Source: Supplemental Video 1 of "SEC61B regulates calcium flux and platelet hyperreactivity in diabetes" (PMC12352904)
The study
The authors compare platelets from people and mice with and without diabetes, using proteomics, calcium measurements and drug treatments. They ask whether SEC61, a protein channel in the endoplasmic reticulum membrane, plays a part in platelet calcium handling and reactivity.

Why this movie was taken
It is an in vitro test of anisomycin, a ribosome inhibitor reported to hold SEC61 in a sealed state. Blood from healthy donors (taken to be human) was incubated with the drug or vehicle, then passed through a fibrinogen-coated microfluidic channel at a shear rate of 1,000/s. Left panel: vehicle, DMSO 0.1% v/v. Right panel: anisomycin 200 µM. Green is taken to be fluorescently labelled platelets; the label is not named in the text available. The printed clock runs from 00:00 to 04:40, presumably min:s, about 3 s per frame. Each panel has a scale bar, length not given; flow direction is not stated.

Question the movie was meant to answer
Does anisomycin treatment change platelet adhesion to the fibrinogen surface under flow, and if so, how?

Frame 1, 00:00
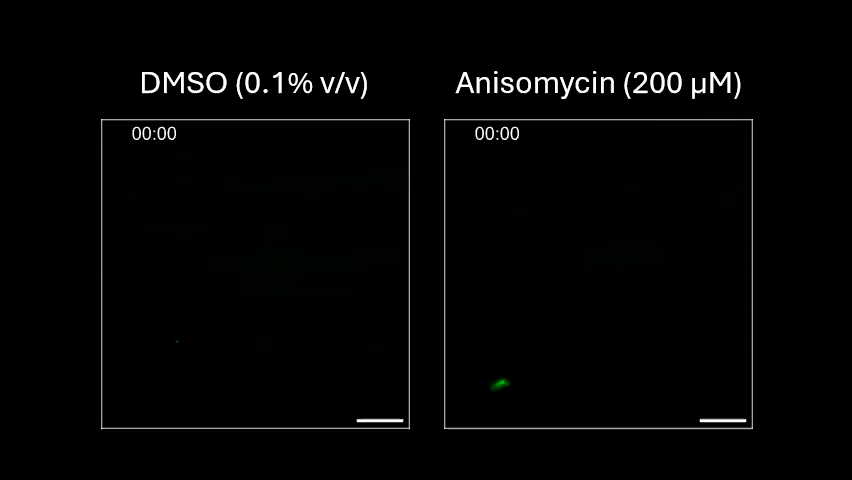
Platelets in flowing blood are about to meet a wall coated with fibrinogen, and the test is how many can hold on. Each platelet carries many copies of the integrin αIIbβ3, which can grip immobilised fibrinogen even before full activation. From other work, that grip signals inward through Src-family kinases, Syk and PLCγ2, and IP3 then releases calcium from the endoplasmic reticulum. Calcium drives integrin activation, spreading and granule release, so a brief contact can become firm attachment against drag. At 1,000/s, an arterial-range shear, weak bonds are easily broken.

SEC61 can also leak calcium out of the ER. If anisomycin seals it, cytosolic calcium might fall and adhesion weaken, although a fuller store could instead release more on stimulation. Platelets have no nucleus and translate little, but blocked ribosomes remain another possible route for a drug effect.

At 00:00 both surfaces are almost bare, so adhesion has barely begun. The vehicle channel has one faint speck, perhaps a single platelet; the anisomycin channel has one larger, brighter, elongated body, possibly a small platelet clump. A single frame cannot show whether either is attached or passing, and one object per channel says nothing yet about the drug.

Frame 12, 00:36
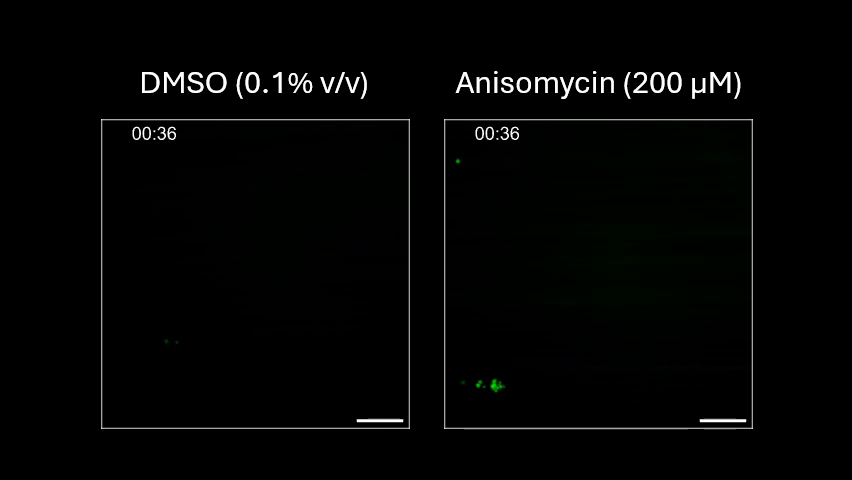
Platelets are beginning to hold on in both channels, and the objects seen at 00:00 now prove to be attached, since both stay in place against the flow through 00:36. In the anisomycin channel, the elongated body resolves into a cluster of several platelets, perhaps by settling onto the wall, though sharper focus could look the same. Smaller platelets appear in a row on one side of it within the first 12 s, and their number and positions then vary, so some probably slide or detach. Elsewhere, one treated platelet shows at 00:12 and is gone by 00:16, a contact too brief to become firm. Another lands near the edge at 00:28, shifts by roughly its own width toward the side where the row is growing, and has stopped by 00:32. Drag should push a sliding platelet downstream, so that side may be downstream.

The vehicle channel gains just one faint platelet beside the first, at 00:32. The neighbours probably gather because attached platelets slow local flow and offer bound fibrinogen as a bridge. Anisomycin clearly does not abolish adhesion, but the treated channel began with a clump, so its lead is not yet a drug effect.

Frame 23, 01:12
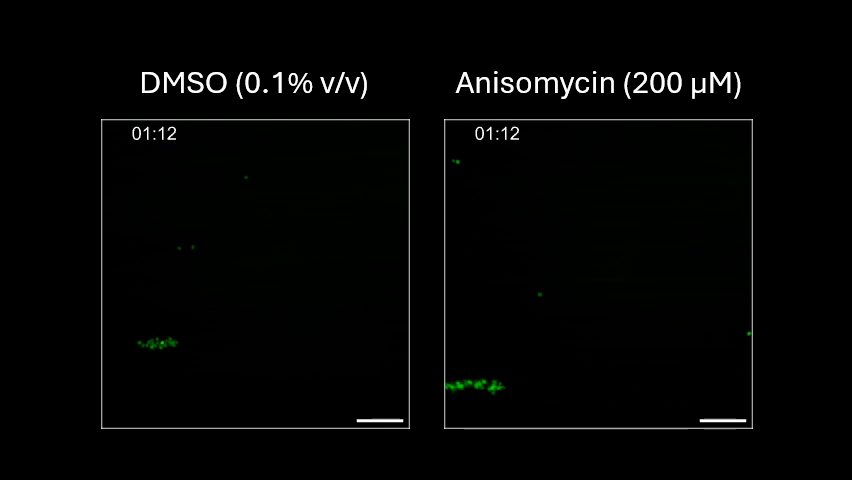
Platelet accumulation now builds on itself in both channels, and vehicle platelets are catching up. Several vehicle platelets appear at once beside the first, by 00:38, as a compact, slightly hazy clump, either a small aggregate landing or very fast recruitment. By 00:52 the clump has opened into a row, and by 01:12 into a crowded strip of perhaps two dozen. The treated cluster lengthens unevenly: outlying platelets come and go until 00:58, then a run of platelets reaches the field edge by 01:06, so its full length is unseen. Treated platelets still cover about twice the area of vehicle platelets.

Both strips grow toward one side while the opposite end stays put, and a vehicle platelet that landed alone above the strip gains its partner on that same side. That lone platelet also creeps slightly that way after landing, so the growing side is probably downstream. Downstream growth would fit capture in flow slowed by attached platelets, held by αIIbβ3–fibrinogen bridges.

New attachments on bare fibrinogen remain rare: three lasting ones in vehicle, while treated platelets add one near the far edge, and another has only just landed at 01:12. Anisomycin has not visibly blocked recruitment so far.

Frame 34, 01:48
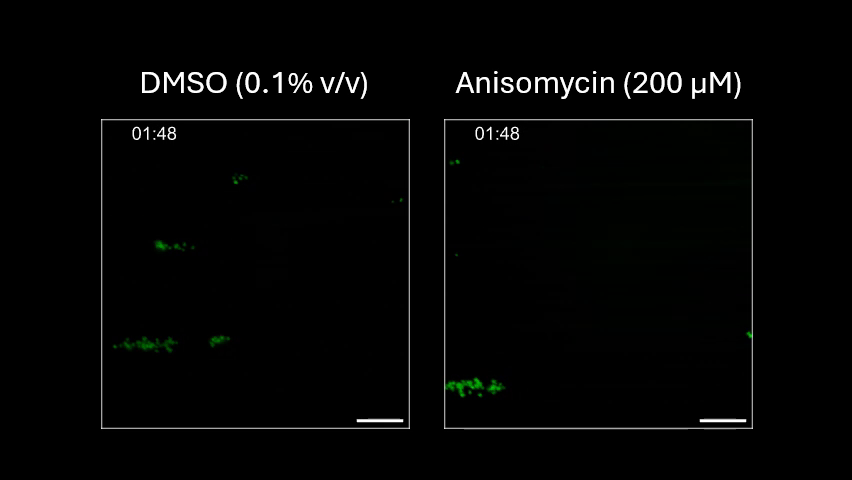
Vehicle platelets now convert new attachments into growing clusters and overtake the treated channel, where most new contacts on bare fibrinogen fail. In the vehicle channel, the pair becomes a row by 01:32 and gains a dense, hazy clump between 01:44 and 01:48, while the lone platelet becomes a small group. A platelet landing beyond the main strip at 01:18 gains neighbours by 01:22 and becomes a cluster by 01:48, after at least one neighbour is lost. A new pair appears near the far edge at 01:48. The rows extend toward the same side, and the 01:18 platelet slipped that way before stopping, strengthening the case for growth downstream.

Among treated platelets, the 01:12 arrival is gone by 01:14 and another, seen at 01:34, is gone by 01:38; one faint platelet persists from 01:24. The far-edge platelet gains a neighbour, and the original cluster thickens slightly, so recruitment is not abolished, but growth beyond the field edge is hidden. Coverage is now nearly equal, about 0.8% for vehicle and 0.7% for treated.

Weaker calcium-dependent integrin strengthening could explain contacts that last only one view, but calcium is not measured here, and these few events could reflect chance.

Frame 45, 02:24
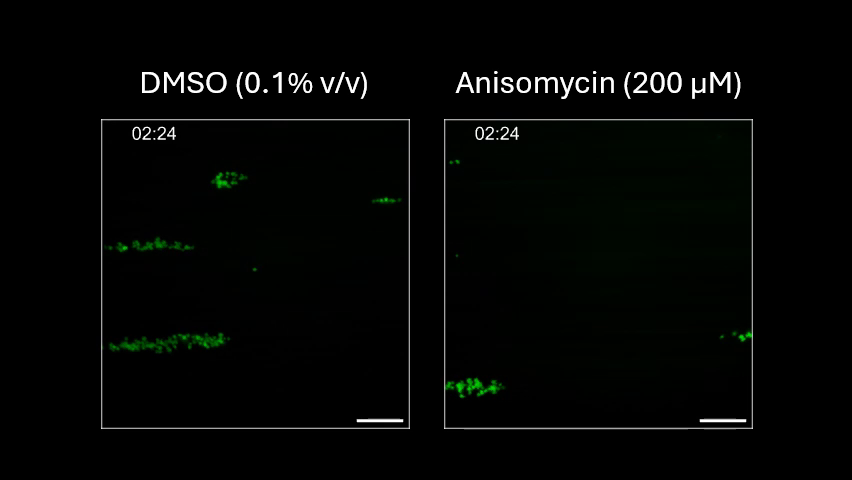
Every established vehicle cluster is now recruiting platelets, while treated platelets build slowly at one site and barely elsewhere; coverage nearly triples in vehicle, to about 2.2%, and rises only to about 0.9% under anisomycin. The vehicle cluster beyond the main strip grows toward it, and the last gap fills between 02:20 and 02:24, making one continuous strip. The row above sends out a single outlying platelet by 02:18, which has become a clump by 02:24. The faint pair near the far edge becomes a short row from 02:12. A platelet lands between the two strips at 02:20 and holds. Growth again favours the same, probably downstream side, where released ADP and thromboxane could be priming platelets, though neither is measured.

Treated platelets are not unable to seed clusters: the far-edge group gains several members by 02:12 and extends in the same direction, which softens my earlier contrast. Still, two contacts at 02:12 and another beside the main cluster at 02:18 are each lost by the next view, and that cluster's visible length is unchanged. This fits weaker bond consolidation, though fewer starting sites and growth hidden beyond the field edge could also contribute.

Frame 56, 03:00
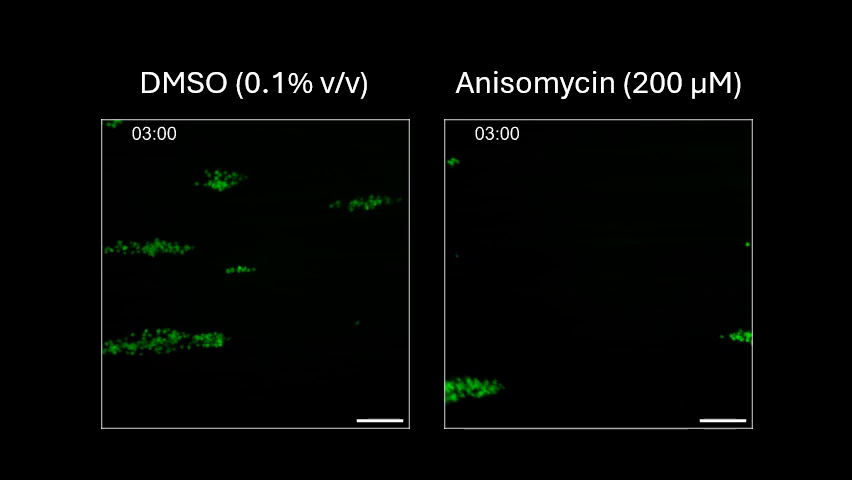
Vehicle platelets are still founding new clusters as well as feeding old ones. The lone platelet between the strips briefly holds a faint neighbour at 02:28, loses it by 02:30, then keeps one from 02:40 and becomes a short row by 03:00. This failed attempt, delay and rapid recruitment fit a founder that must first stabilise or become activated before it captures others, though chance arrival is possible. The far-edge row becomes a broad cluster extending toward the usual side, another group appears at the field margin from 02:28, and one new platelet holds from 02:44.

The main vehicle strip widens, but its join thins between 02:48 and 03:00 to a narrow bridge of dim platelets, so consolidation is partly reversible there. Platelets may have detached, or the end clump may have pulled inward by actomyosin contraction.

Treated platelets thicken their two larger clusters and turn the marginal pair into a small group, so recruitment persists under anisomycin. Coverage rises by about the same proportion in both channels, roughly 60%, but from a much smaller base in the treated one. Open fibrinogen there stays nearly bare; a new platelet at 03:00 is untested. The drug contrast now looks strongest in the number of growing sites.

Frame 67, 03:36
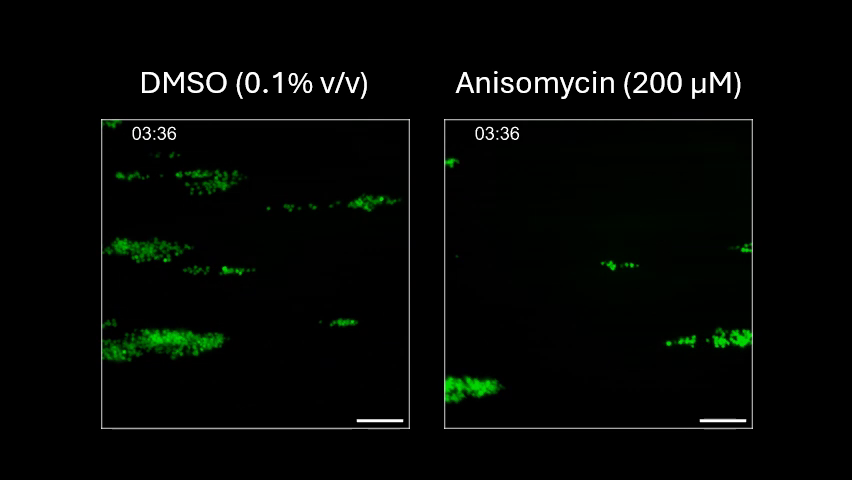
Treated platelets now found growing clusters on open fibrinogen, so the drug has not removed that ability. The untested treated platelet of 03:00 holds its place, gains a neighbour at 03:04 that is lost by 03:10, and recruits again from about 03:18, becoming a short row by 03:36. A mid-field pair lands by 03:10 and has several members by 03:14; very fast recruitment or an arriving small aggregate could explain this. Another contact at 03:10 is gone by 03:14. The far-edge treated cluster thickens and sends out a string toward the usual side, whose leading clump slides that way before settling. The original treated cluster stops spreading within view. Coverage nearly doubles in both channels, which weakens my contrast in growing sites and suggests delayed or reduced seeding, or chance, rather than failed consolidation everywhere.

Vehicle platelets still cover about two and a half times more surface. Their lone platelet of 02:44 gains neighbours by 03:10 and becomes a compact cluster, while three clusters extend broken strings on that same side. In the main strip, a dense mass thickens the end opposite the growing side at 03:04, refilling the join, and by 03:20 its brightness has spread along the strip toward the usual side. Sliding or rolling of loosely held platelets over attached ones would explain this and supports that side being downstream. The core then brightens, probably as platelets pack or layer.

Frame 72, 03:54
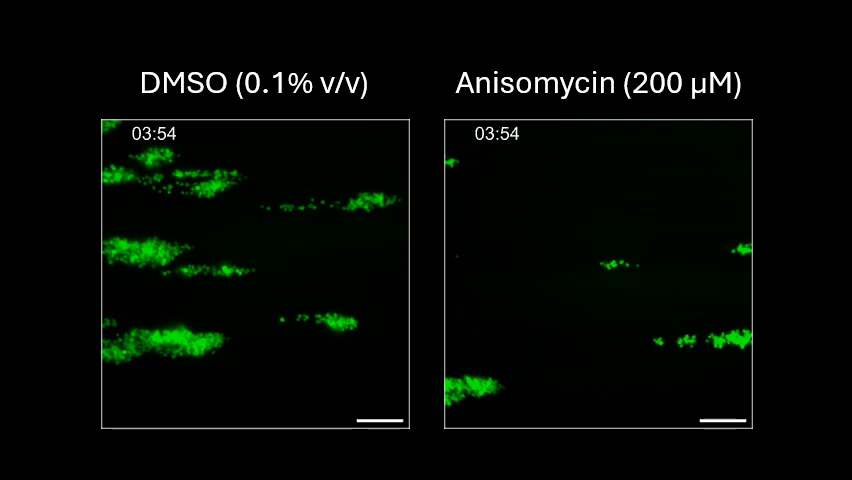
Vehicle platelets now build mainly on platelets already attached, and their clusters grow denser and probably thicker; coverage climbs from about 6.6% to 11% in under 20 s. The faint group above the upper row gains members from 03:40 and is a dense cluster by 03:54, and the marginal row beside it fills in over the same period. The compact lone cluster enlarges from 03:44, then adds outlying platelets on the usual side. Hazy brightening over the larger cores suggests platelets stacking above the focal plane, where αIIbβ3 would bridge neighbours through fibrinogen; released ADP and thromboxane may be helping, unmeasured here.

Treated platelets turn over with little net gain, their coverage rising only from about 2.6% to 2.8%. The mid-field group loses members by 03:40 and rearranges without growing, while the newer group at the field margin thins, then refills by 03:54. The far-edge string breaks into clumps as its leading end advances slightly, by sliding or replacement, and the original cluster is unchanged. Treated platelets can found clusters, but amplifying them looks weaker in this interval. That fits reduced calcium-dependent activation, without identifying SEC61 as the cause.

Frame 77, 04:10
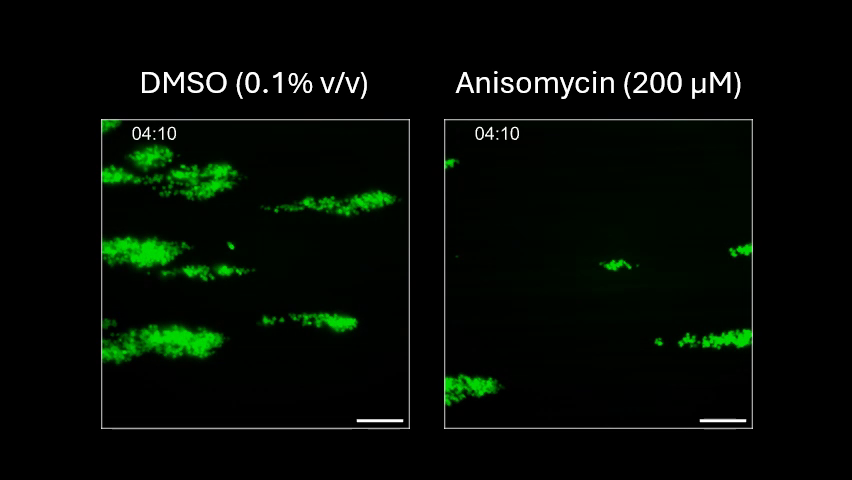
Vehicle platelets now fill the gaps within their broken strings, so scattered outliers become continuous aggregates. The string trailing from the far cluster thickens from 04:00, and by 04:10 the one from the compact lower cluster has filled in and reached further toward the usual side. The upper row's two strands broaden from 04:04 and nearly merge by 04:06. Each outlier probably serves as an anchor, so sites for platelet–platelet bridging multiply and recruitment speeds up. The main strip already runs past the field edge, so any lengthening is hidden; within view it mostly brightens, probably by stacking. A bright body on open fibrinogen at 04:10, perhaps a small aggregate, may only be passing.

Treated platelets do the same on a smaller scale: the far-edge string's inner clumps join the core by about 04:06 while its leading clump stays separate, and the marginal group extends slightly. The mid-field group only compacts and the original cluster is nearly unchanged. Treated coverage rises by roughly a tenth while vehicle coverage rises by nearly a third, which still fits weaker amplification, although fewer anchors alone could explain it.

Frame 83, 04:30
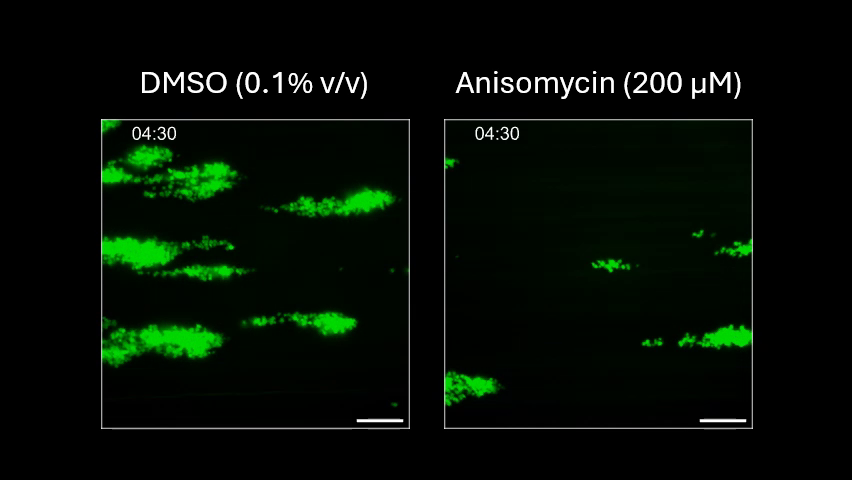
Vehicle platelets turn a fresh contact into a string within seconds, so amplification is now fast. The bright body I thought might be passing was attached: it holds its place, has a short row beside it by 04:14, and by 04:30 its string almost reaches the neighbouring cluster, again growing toward the usual side. The lone platelet that landed at 02:44 took over 20 s to recruit, so a small aggregate may be a stronger founder than a single platelet, or nearby clusters may already be priming arrivals with ADP and thromboxane. The far vehicle cluster's core brightens, probably by stacking. Single platelets land on open fibrinogen from 04:20–04:24, still without lasting recruitment, and the lowest slides toward the usual side before arresting.

Treated platelets also amplify: the far-edge core thickens and brightens, its leading clump lengthens, and the marginal group extends while a few platelets settle just beyond it from 04:24. Coverage rises by about a fifth in both channels, which softens my claim of weaker amplification, though stacking in the vehicle clusters adds platelets that covered area does not show. The lasting contrast is fewer, smaller clusters, which fits reduced early capture or stabilisation without separating them.

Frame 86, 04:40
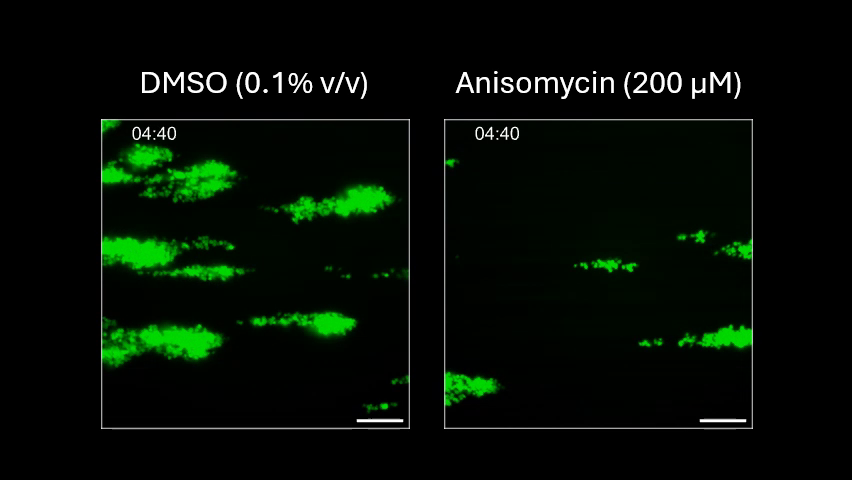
Vehicle platelets that arrived alone on open fibrinogen now become founders. The lowest, after sliding to a stop, gains neighbours from 04:32 and forms a short row by 04:36. The lone mid-field platelet gains a companion at 04:36 and several scattered neighbours by 04:40, as the marginal row lengthens and a new marginal group appears. Recruitment within 10–20 s of attachment weakens my idea that small aggregates are needed for fast seeding; priming by soluble agonists from nearby clusters is possible. The far cluster's core also broadens, probably by platelet–platelet bridging.

Treated platelets also amplify: the mid-field group, which had mostly compacted, extends toward the usual side from 04:36, and the small group beside the marginal cluster lengthens by 04:40. Their original cluster, however, has not spread within view since about 03:10. Anisomycin therefore leaves adhesion and recruitment possible, but coverage ends near 4%, against about 19% for vehicle. That fits weaker calcium-dependent activation, yet one field per condition, without calcium data, cannot separate SEC61 sealing from ribosomal or off-target effects, or from chance seeding.

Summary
Flowing platelets must grip immobilised fibrinogen through αIIbβ3. From other work, calcium signalling then strengthens integrin binding and drives granule release, allowing attached platelets to capture others. At 00:00 both surfaces were nearly bare, although the anisomycin channel already held a small cluster, and treated platelets covered more surface until about 01:45. By 01:48 vehicle platelets had drawn level by building several clusters, while most new contacts by treated platelets on bare fibrinogen were lost within one view. By 03:00 vehicle clusters had multiplied, and some lone platelets recruited neighbours only after a delay. Treated platelets founded a few growing clusters between 03:00 and 03:36, so the drug did not abolish seeding. By 04:10 vehicle platelets had filled broken strings into continuous aggregates, and their brightening cores suggested stacking. From 04:10 to 04:40 new vehicle contacts became strings within seconds, perhaps helped by ADP and thromboxane, which were not measured. Treated platelets kept recruiting, but ended with fewer, mostly smaller clusters. Growth in both channels strongly favoured one side, probably downstream.

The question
In these fields, anisomycin-treated platelets accumulate less on fibrinogen under flow, but still adhere and recruit. The movie answers this partly. Coverage is about equal at 01:48 (0.8% vehicle, 0.7% treated), differs about 2.5-fold from 02:24 to 03:36, and about 4.5-fold from 04:10 to the end (19% against 4% at 04:40). The treated channel's larger start makes its lower end point more striking. Early treated platelets also look brighter, so the two channels' brightness is not comparable, but that would favour counting treated platelets. However, this is one field per condition, with no replicates shown, and clusters in both channels run past the field edge. Calcium is not measured, so the movie cannot attribute the effect to SEC61 sealing rather than ribosomal, off-target or toxic effects.

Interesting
1. Platelets extend clusters toward one side while the opposite end stays nearly fixed. Lone platelets that move after landing creep toward that same side, and so does a dense mass along the main vehicle strip, so the side is probably downstream. That favours trapping in slowed, agonist-rich flow over upstream collision; which of slow flow and agonist matters is not shown. Track beads to confirm flow, and add apyrase or aspirin.

2. Anisomycin may impair the step from first contact to firm attachment. At least five treated contacts on bare fibrinogen vanished within one view, about as many as lasted, whereas no well-isolated vehicle contact was seen to be lost. Later growth is mixed: the treated far-edge cluster became a substantial strip, while the original treated cluster stopped spreading within view after about 03:10. Confidence is low, because events are few and brief contacts by dimmer vehicle platelets are easier to miss. Count contact lifetimes and age-matched growth across many fields and donors, with calcium imaging.

3. Platelets rarely found clusters on bare fibrinogen, yet accumulate readily beside attached ones. Shear alone is an unlikely reason: in other whole-blood work, adhesion to fibrinogen rose with shear up to 1,500/s and was abolished by blocking αIIbβ3 with abciximab (PMC1868016). Attached platelets may offer slower flow, released agonists, or von Willebrand factor to GPIb. The pattern is clear; the mechanism is a guess. Vary the fibrinogen coating, block GPIb or αIIbβ3 in turn, and image von Willebrand factor on the clusters.

